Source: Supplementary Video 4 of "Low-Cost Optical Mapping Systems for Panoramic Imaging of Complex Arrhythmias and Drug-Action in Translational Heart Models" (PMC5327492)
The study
The authors build three fluorescence imaging systems from inexpensive CMOS cameras and test them on isolated, Langendorff-perfused pig hearts, with additional tests on rabbit hearts.

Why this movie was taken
It is sample data from the second system, which images membrane voltage (dye RH237) and intracellular free calcium (dye rhod-2AM) simultaneously from the front and back of one pig heart. The heart is electrically paced at a point every 500 ms; blebbistatin reduces contraction. Four panels, left to right: Voltage 1, Calcium 1, Voltage 2, Calcium 2. Each voltage/calcium pair shares one viewpoint; the labels do not say which is anterior or posterior. Colours show normalized fluorescence, from black/dark red through orange to yellow-white, presumably low to high; no colour bar is shown. Cameras recorded 120 × 160 superpixels at 400 frames per second; playback speed is not stated. No clock, scale bar or stimulation mark is visible in the frames supplied.

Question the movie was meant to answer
How do the voltage and calcium signals change across the two heart surfaces during pacing, and how do they compare in place and time?

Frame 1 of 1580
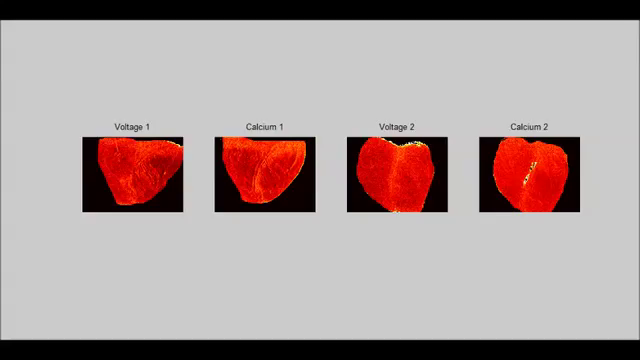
The ventricles of an isolated pig heart, kept alive by perfusion through the coronary arteries, are seen from two opposite sides, with the base at the top and the apex pointing down. In pig ventricle, a paced beat starts when the stimulus opens sodium channels in nearby myocytes. Current through gap junctions then carries the action potential from cell to cell, fastest along the fibres. In each myocyte, L-type calcium channels open and trigger calcium release from the sarcoplasmic reticulum through ryanodine receptors; SERCA and sodium-calcium exchange later clear it. RH237 reports the membrane voltage and rhod-2 the free calcium, so the paired views test whether calcium follows voltage across the tissue. Blebbistatin blocks myosin, uncoupling this signalling from contraction.

Both ventricular surfaces now show low, fairly even voltage and calcium, with no wavefront separating active from resting myocardium. The heart is probably in diastole, with its membranes repolarized, although a single normalized frame cannot say whether calcium clearance is finished. Faint bands running from base toward apex probably mark the interventricular grooves, where vessels and fat overlie the muscle. The speckled streak along the groove in Calcium 2, like the bright basal rim in Voltage 2, is more likely unreliable normalization of weak signal than local calcium release or depolarization.

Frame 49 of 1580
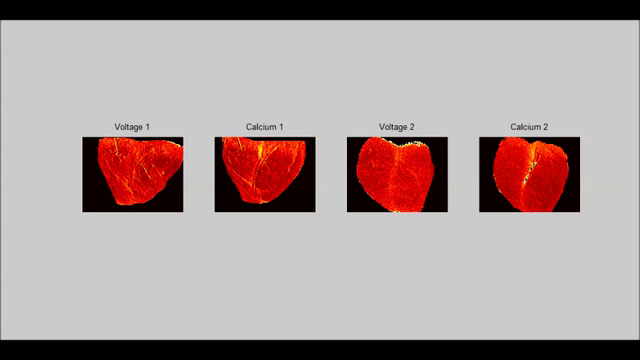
The ventricular myocytes are probably finishing their recovery from the previous beat, still clearing cytosolic calcium while their membranes stay repolarized. Rhod-2 signal dims gradually across most of both surfaces, with no travelling edge, whereas RH237 stays nearly flat in both views. A broad, slow fall in calcium under steady voltage would fit SERCA pumping calcium back into the sarcoplasmic reticulum, with sodium-calcium exchange exporting some, though slow movement or baseline drift could contribute.

Against this decline, the groove near the base brightens in both calcium views, and thin vessel-like lines sharpen in Voltage 1 and Calcium 1. Because such lines appear in both signals and follow anatomy, they more likely reflect slight tissue movement, perhaps residual relaxation or filling despite blebbistatin, than local calcium release. No activation wavefront has appeared, so the next paced beat is not yet visible.

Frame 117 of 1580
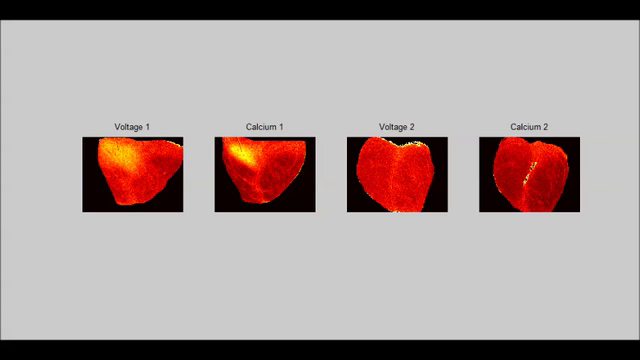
The next paced beat has begun: myocytes near the base in view 1, on one side of the groove, have depolarized and are recruiting their neighbours through gap junctions. RH237 signal rises there first, faintly, and a smaller rhod-2 patch follows in the same place, reaching half its height several milliseconds later if beats are 500 ms apart. Both then enlarge, but the depolarized area stays wider than the high-calcium area. That order fits calcium-induced release, since L-type channels and ryanodine receptors need milliseconds after the upstroke to raise cytosolic calcium; wider light scatter in the voltage signal could exaggerate the difference. The earliest myocytes lie at the tip of a thin straight line that comes down from the base in both dyes and does not branch like a vessel. This is probably the pacing lead, so the patch is very likely the pacing site. The oblique, elongated patch suggests faster conduction along the local fibres.

Beforehand, calcium kept falling and the vessel-like lines faded, supporting late diastolic recovery with motion settling. View 2 shows no activation in either signal, so the wave has not visibly reached that surface.

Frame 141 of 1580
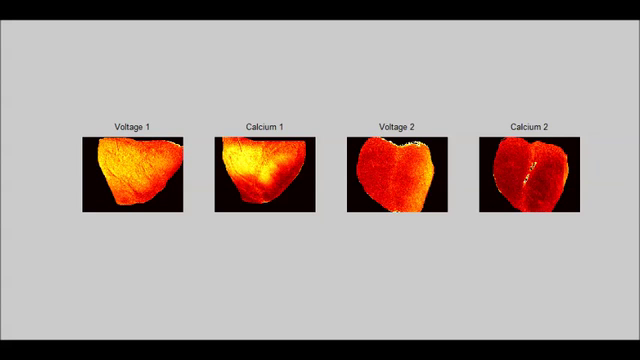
The action potential is now sweeping out of the paced region and around the heart, as each depolarized myocyte drives the next through gap junctions. In view 1, RH237 signal spreads across the groove and toward the apex until most of the surface is depolarized. The rhod-2 front follows, crossing the groove in a lobe, yet calcium stays low near the apex where voltage has already risen. This trailing persists as the wave travels, strengthening the case for calcium release triggered by the upstroke, though light scatter may still widen the voltage front. The lobed calcium edge probably reflects uneven conduction around the groove or fibre direction.

In view 2, one lateral margin depolarizes first and the signal advances toward the groove; calcium has risen only along that margin. If the views are unmirrored, it adjoins the paced side, so the wave probably wrapped around the lateral wall. Early-activated myocytes remain depolarized with high calcium, consistent with the plateau.

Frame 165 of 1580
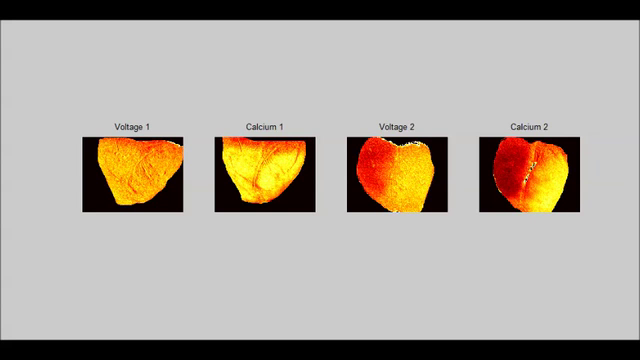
Activation of view 1 is complete, and the same beat is now crossing view 2, where still-resting myocytes border tissue already in its plateau. RH237 signal has become nearly uniform over view 1, and rhod-2 has filled in the apex and the far side of the groove, the regions that lagged before. The apical calcium delay was therefore only late release, not failure.

In view 2, depolarization spreads from the lateral margin to the groove, then seems to slow there, edging across mainly toward the apex. Slower conduction across the groove is possible, but overlying fat and vessels could also sharpen that boundary. Calcium again trails: it rises first along the apical part of the margin and expands obliquely, while tissue near the base is already depolarized with less calcium. The far side remains low in both signals.

Vessel-like lines sharpen again in view 1 as calcium peaks, probably reflecting residual contraction despite blebbistatin.

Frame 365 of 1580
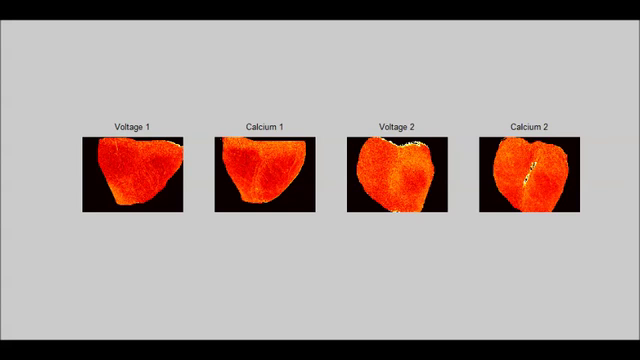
The ventricles finish activating and then repolarize, with myocytes clearing calcium as potassium currents outlast the declining L-type current. In view 2, the tissue beyond the groove is depolarized from two sides: the front from the groove keeps advancing, while RH237 also rises early along the far lateral margin, so the last myocytes to fire lie between them and at the base. Rhod-2 shows this more clearly, the margin leading the tissue inside it by roughly 5–10 ms if beats are 500 ms apart. A second limb of the wave has therefore probably passed around the other side of the heart and merged with the first, although a breakthrough from deeper muscle near that margin could look the same. Calcium fills the base last.

Recovery is slower than activation and has no sharp front. RH237 fades broadly, then more deeply in patches flanking the groove in view 1, with the apical margin lagging. In view 2, the last-activated side starts dimming early while its calcium stays high. Its action potentials are shorter (about 260 ms to 80% recovery, against about 290 ms on the early side), roughly cancelling its late activation, whereas calcium decay partly preserves the activation order.

Surface lines sharpen in all panels after calcium peaks, and rhod-2 signal near the basal groove temporarily drops; both then reverse, which fits delayed residual contraction. The similar late patches in both dyes could reflect linked recovery, but shared motion or optical crosstalk limits fine comparison.

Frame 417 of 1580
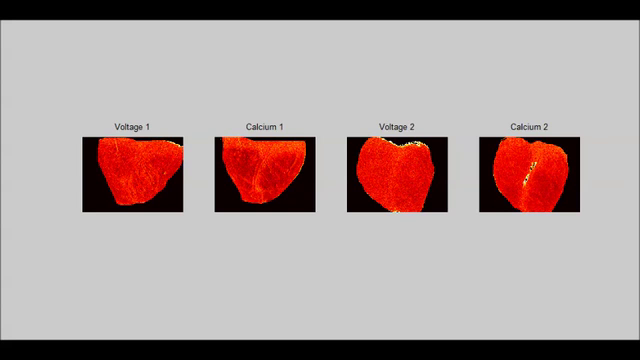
The myocytes complete repolarization while calcium removal continues. RH237 signal falls first to a nearly even level in view 1, where the late apical margin catches up. View 2 follows, with the groove and the tissue beside it dimming last. Outward potassium current has probably returned these membranes close to rest, with no front because each region recovers largely on its own timetable. The groove's late signal could be longer action potentials, but overlying fat or motion may also explain it.

Rhod-2 falls more slowly and less evenly, staying higher near the base and groove after voltage has flattened. This fits SERCA and sodium-calcium exchange still clearing calcium from repolarized cells.

Vessel-like lines sharpen a second time in view 1, in both dyes, then fade while calcium keeps falling. That reversal suggests a brief mechanical movement, probably relaxation, so the residual rhod-2 pattern along the groove is partly motion. No new beat has started.

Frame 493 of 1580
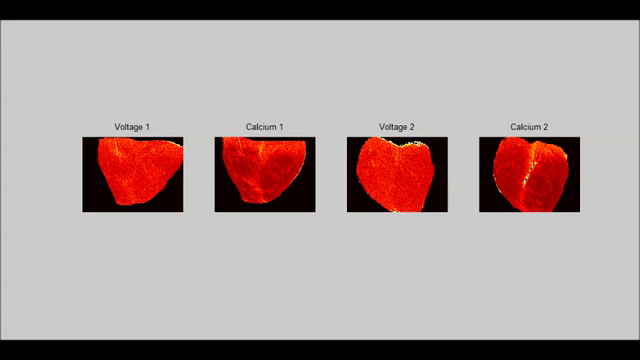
The myocytes keep clearing calcium through late diastole with their membranes near rest, and at the very end the next paced beat just begins. RH237 stays nearly level in both views, while rhod-2 falls across most of the muscle, faster at first and then levelling off. In view 2, one side of the groove dims earlier and deeper toward the apex, and the other side partly catches up. This fits SERCA and sodium-calcium exchange slowing as cytosolic calcium nears its diastolic level. Then, in view 1, a faint RH237 glow appears at the same basal spot where the last beat started, at the tip of the probable pacing lead; rhod-2 has barely moved there and no front has spread.

The basal groove instead brightens in both calcium views and then partly fades. Calcium release there is unlikely: vessel-like lines sharpen in both dyes at the same time, and RH237 along the groove in view 2 brightens faintly too. Tissue movement, perhaps late relaxation or filling, is more likely. The same brightening preceded the last beat by the same interval, so the movement recurs with each cycle, and a high groove signal is not a safe sign of slow calcium clearance.

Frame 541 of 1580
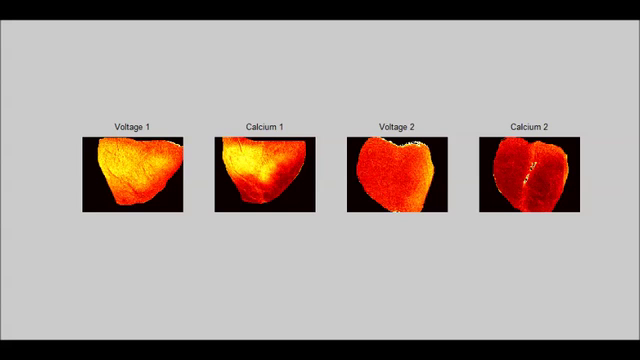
A second paced beat spreads from the same basal patch in view 1, its myocytes again recruiting neighbours across the heart. RH237 rises there first, with a small rhod-2 spot inside it that grows into the same oblique streak. The repeated shape strengthens the case that this is the pacing site and that fibre direction guides the spread. The wave reaches the stage seen in the first beat about 400 movie frames later; if each stimulus captures, that interval is 500 ms, so the spread from the first visible rise to this stage took roughly 65–70 ms.

Spread is gradual at first, then most of view 1 depolarizes rapidly. Tissue beyond the groove shows as a bright area, but it depolarizes after the tissue between it and the paced patch, so it is not a separate earlier focus. A strip there, about an eighth of the visible width, does depolarize almost together, within roughly 2–3 ms. Deeper muscle or Purkinje fibres may have helped spread activation beneath it, or the front may simply meet that surface nearly broadside. Calcium trails again, with the apex still low. In view 2, the same lateral margin depolarizes, with calcium only beginning to rise at its edge; elsewhere the myocytes remain in diastole.

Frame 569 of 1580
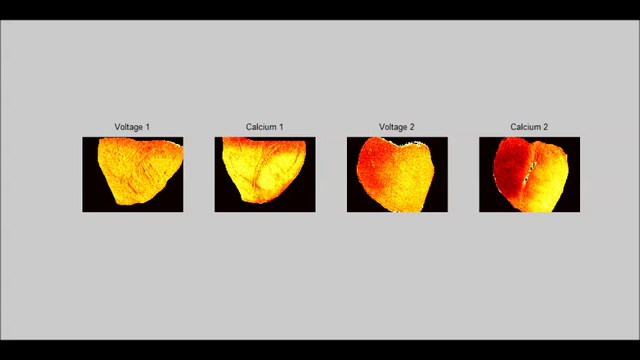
The second beat completes activation of view 1 and crosses about half of view 2, repeating the first beat's route. RH237 becomes nearly uniform in view 1, while rhod-2 extends in a lobe beyond the groove before filling the far margin and apex. Calcium therefore follows the voltage route there too: the tissue beyond the groove releases calcium ahead of the far margin and apex, because the wave reached it first, not because it fired separately.

In view 2, depolarization moves steadily from the lateral margin to the groove, then crosses mainly toward the apex. Calcium rises first along the apical margin and broadens obliquely; the basal side lags, and myocytes beyond the groove have not visibly released calcium. In view 2, calcium reaches comparable stages of spread roughly 13 movie frames after voltage, about 16 ms if beats are 500 ms apart. Release delay, dye kinetics and light scatter probably all contribute. The matching sequence argues for stable capture and conduction, rather than a chance route.

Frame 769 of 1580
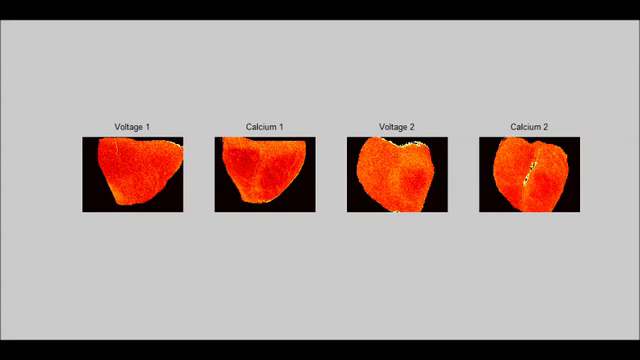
The ventricles pass through the second beat's plateau and begin repolarizing, as potassium currents overtake the waning L-type current and calcium removal outpaces release. View 2 finishes depolarizing first, the front from the groove again meeting early activity along the far lateral margin; rhod-2 then fills that side from both edges, reaching the base last. View 1 recovers ahead of view 2, matching their activation order: RH237 falls broadly and is now low except along the lagging apical margin, roughly 250–300 ms after activation if beats are 500 ms apart.

In view 2, the early-activated side develops the deepest patch of both repolarization and calcium decline. The patch is the exception on that side: its action potentials last about 270 ms, while those around it, including the margin that fired just before it, last about 290–315 ms. The last-activated side also has short action potentials, about 260 ms, so both sides recover at about the same time despite firing roughly 40 ms apart.

Surface lines again strengthen after calcium peaks, while rhod-2 signal drops near the basal groove, then both reverse. Their repetition supports delayed residual contraction. The matching recovery patches could reflect linked voltage and calcium, but motion or crosstalk remains possible.

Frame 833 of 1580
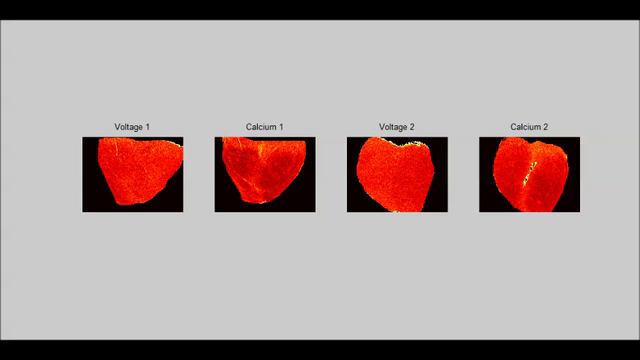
The ventricular myocytes finish the second beat's repolarization while calcium removal continues, so the two signals separate again. In view 1, the late apical margin catches up first. In view 2, RH237 falls in tissue around the early-repolarized patch until the patch disappears: its neighbours have reached the same resting level. Both surfaces are then nearly level, roughly 300 ms after activation if beats are 500 ms apart, leaving time to recover excitability before the next stimulus.

Rhod-2 keeps falling under this steady voltage, deepest toward the apex on view 2's early-activated side. The base of that side stays higher, but its calcium signal is small throughout, so fat or motion may blur its decay. This fits SERCA and sodium-calcium exchange working on after repolarization, and argues against crosstalk explaining the whole calcium signal.

Vessel-like lines sharpen in view 1 in both dyes, less than after the calcium peak, then largely fade in voltage, at the same phase as in the first beat, probably marking relaxation. The basal groove then brightens in Calcium 1 as surrounding muscle dims, so that residual remains suspect as motion.

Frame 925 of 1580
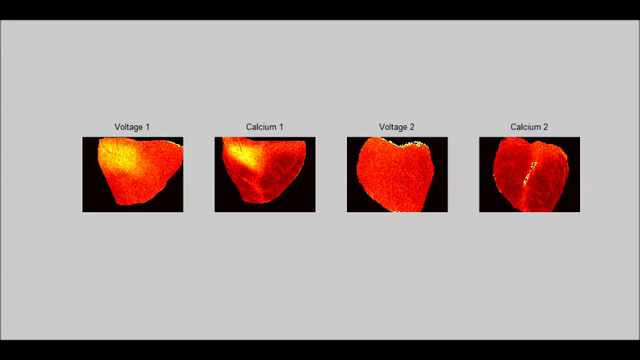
The ventricles complete another diastole, and then a third paced beat starts from the same basal patch in view 1. RH237 rises there faintly before rhod-2 does. Calcium then appears as the familiar oblique streak inside the depolarized area, and both signals widen toward the groove and apex, voltage staying ahead. The onset comes roughly 400 movie frames after the second beat's, supporting regular one-to-one capture, with membranes recovered enough to conduct again. View 2 stays level in voltage, so the wave has not visibly reached it.

Before that, rhod-2 falls across most muscle. In view 2 the early-activated side drops first and the other side partly catches up, as SERCA and sodium-calcium exchange probably approach diastolic balance. The basal groove brightens in both calcium views, then fades before activation. Surface lines sharpen in both dyes of both views around the same time, so this recurring signal is most likely mechanical, perhaps late relaxation or filling, rather than spontaneous calcium release.

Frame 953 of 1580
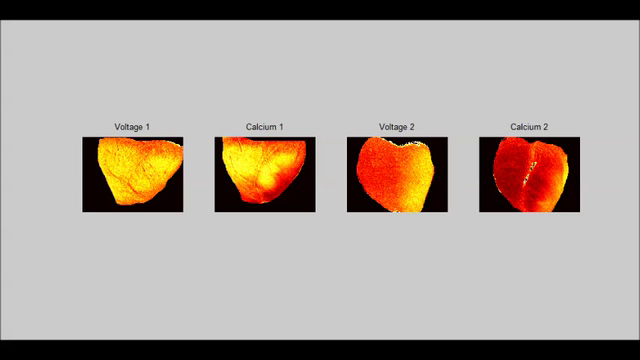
The third beat now runs around the ventricles in two directions at once, and calcium release follows in the myocytes it has already depolarized. RH237 begins rising along view 2's lateral margin while view 1's apex is still partly resting, so the wave probably wraps around the lateral wall while also crossing view 1. By the end, view 1 is almost wholly depolarized, and view 2's front nears the groove, with resting myocytes beyond it.

In view 1, rhod-2 appears beyond the groove as a small, nearly separate spot, then enlarges into a lobe joined to the paced region; the far margin and apex stay low. RH237 had already brightened there, but only after the tissue on the paced side of the groove, so the voltage signal shows no separate earlier focus. The gap in calcium more likely comes from the weaker signal over the groove's vessels and fat, though deeper muscle or Purkinje fibres may still speed the front beyond it. In view 2, calcium rises clearly along the margin roughly 10–15 movie frames after voltage, then spreads along its apical part, so the earlier delay is holding from beat to beat.

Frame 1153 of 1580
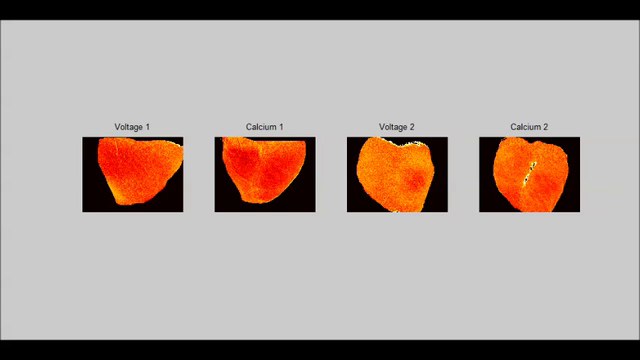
The third beat passes through its plateau and into repolarization in the same order as before, so action potential and calcium recovery, not just activation, are repeating from beat to beat. In view 2, depolarization completes between the groove front and the far margin, while rhod-2 still lags beyond the groove, where calcium release reaches the base last. Both signals then stay high before falling together. RH237 is now low over most of view 1 except the lagging apical margin, while view 2 remains partly depolarized outside the same early-repolarizing patch. Early activation does not explain that patch: the lateral margin beside it fires slightly earlier but stays depolarized about 40 ms longer to 80% recovery. The fixed patch therefore probably reflects regional differences in repolarizing current.

Rhod-2 falls in patches flanking view 1's groove and near view 2's voltage patch, but also along the apical margin of view 2's late-activated side. Calcium decay therefore follows activation order only in part; local SERCA and sodium-calcium exchange rates probably matter too. Surface lines and the basal-groove calcium dip again appear after calcium peaks and fade, as expected for residual contraction, so fine recovery timing remains uncertain.

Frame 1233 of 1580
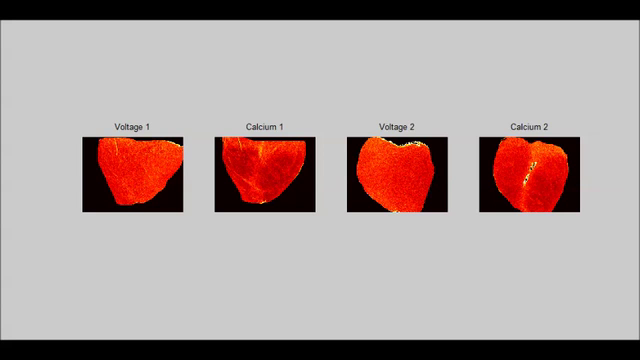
The ventricular myocytes complete the third beat's repolarization, while calcium removal outlasts it for the third time. RH237 signal levels first in view 1, as its apical margin catches up, then in view 2, where the early-repolarized patch is absorbed as its neighbours reach the same level over roughly 60 ms, if beats are 500 ms apart. If that interval holds, the membranes have over 100 ms near rest before the next stimulus, probably enough for sodium channels to recover.

Rhod-2 continues falling under flat voltage, deepest on both flanks of view 1's groove and toward the apex on view 2's early-activated side. Slower clearance than repolarization fits SERCA and sodium-calcium exchange.

Vessel-like lines in view 1 peak around the end of repolarization, then largely fade in voltage. Many appear as paired bright and dark edges, as expected when fixed vessels shift, strengthening the case for movement. Relaxation is likely, as falling calcium leaves troponin and residual cross-bridges detach. The basal groove brightens in Calcium 1 only afterward, so it is probably part of this mechanical sequence.

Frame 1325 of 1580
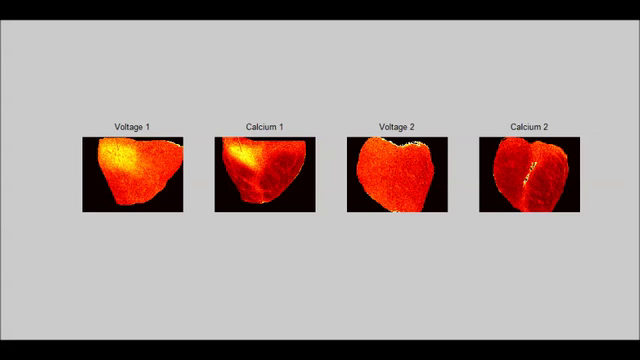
The ventricles finish a third diastole and a fourth paced beat begins, so excitability has again recovered before the stimulus. Myocytes at the same basal site in view 1 depolarize, and a small rhod-2 streak forms inside the wider RH237 patch. Both grow toward the groove and apex, reaching the third beat's early stage about 400 movie frames later, as regular one-to-one capture predicts. View 2 remains level in voltage, not yet visibly activated.

Before this, myocytes kept clearing calcium. In view 2, the late-activated side catches up with the other, whose base stays higher. No separate focus of depolarization appears, so I see no sign of spontaneous triggered activity.

The basal groove brightens in both calcium views and fades before activation, while surface lines sharpen in both dyes. In view 1 these lines return more strongly than at the end of repolarization, so the tissue moves twice during recovery. This diastolic movement recurs once per paced cycle, as expected if each beat drives it. View 2's groove signal fades slightly later; late relaxation may be uneven, though its cause remains unproven.

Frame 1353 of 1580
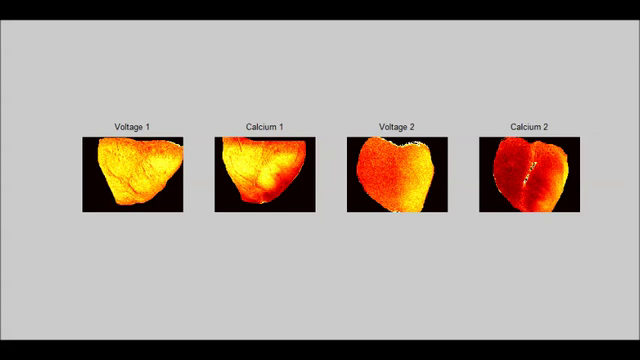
The fourth beat spreads through both ventricular surfaces, and sarcoplasmic reticulum calcium release follows the depolarization. RH237 widens gradually from the paced patch, then most of view 1 depolarizes quickly, including tissue beyond the groove. View 2's lateral margin starts to depolarize before view 1's apex has finished, again consistent with wrapping around the lateral wall, and its front then moves toward the groove. Rhod-2 follows along that margin roughly 11 movie frames behind voltage, about 14 ms if beats are 500 ms apart, and strengthens toward the apex, so the delay has not changed from earlier beats.

In view 1, calcium beyond the groove rises along an oblique band that touches the paced region from early on, with a dimmer line along the groove. Overlying vessels or fat could create this apparent gap, and the voltage front reaches that tissue without a separate focus, so deep breakthrough remains possible but unproven. The far margin and apex still lag. The stage reached matches the third beat's 400 frames earlier, with no obvious alternation in conduction or calcium timing.

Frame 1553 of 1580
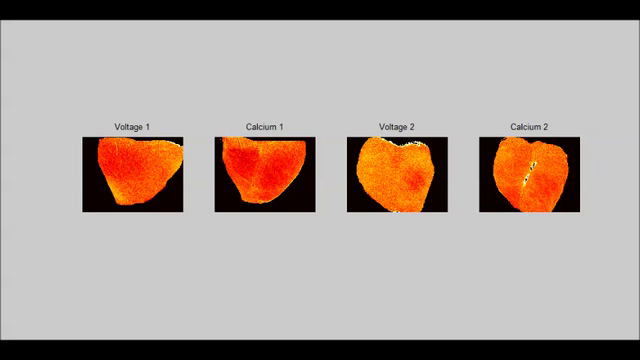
The fourth beat passes from plateau into repolarization, with rhod-2 calcium falling alongside voltage as L-type current wanes and potassium currents, SERCA and sodium-calcium exchange take over. View 2 first finishes depolarizing, its far lateral margin again firing slightly before the tissue just inside it, while calcium release beyond the groove lags and fills its base last. RH237 is now low across most of view 1 except the apical margin, and the familiar early-repolarizing patch has appeared in view 2. Calcium is low around that patch but over a wider area, and also along the apical margin of the late-activated side, so recovery again departs from strict activation order.

Surface lines peak in view 1 before view 2, roughly 20–25 ms apart if beats are 500 ms apart, and then fade in both. This follows the activation order, although the lag is only about half the 45 ms by which voltage reaches view 2 later, as expected if the two surfaces pull on each other. It strengthens the case for residual contraction triggered by the calcium transient. The basal-groove rhod-2 dip comes and goes with these lines, so it is probably mechanical too.

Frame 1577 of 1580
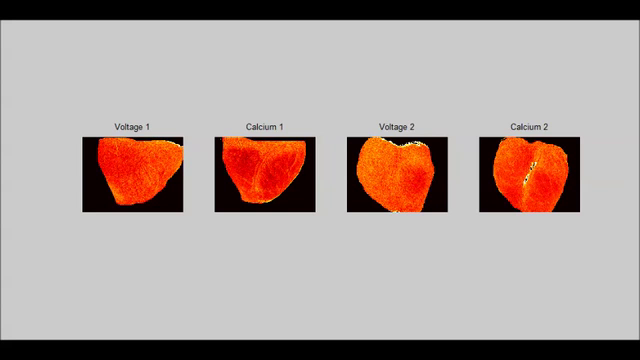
The fourth beat's repolarization is nearly complete in view 1 and still under way in view 2, as outward potassium current returns the last depolarized myocytes toward rest. RH237 falls along view 1's lagging apical margin until it almost matches its surroundings. In view 2 it falls across the rest of the surface, so the early-repolarized patch broadens and loses contrast without quite disappearing. Recovery again has no travelling front.

Rhod-2 continues to fall, deepest on both flanks of view 1's groove and toward the apex on view 2's early-activated side, consistent with ongoing SERCA and sodium-calcium exchange. Vessel-like lines, including paired edges along view 1's groove, sharpen again in both dyes, as expected if relaxation is shifting the tissue.

The movie stops before diastole. Across four beats, calcium rises after voltage along the same route, and in the three full recoveries it falls later and less evenly; motion limits finer comparison.

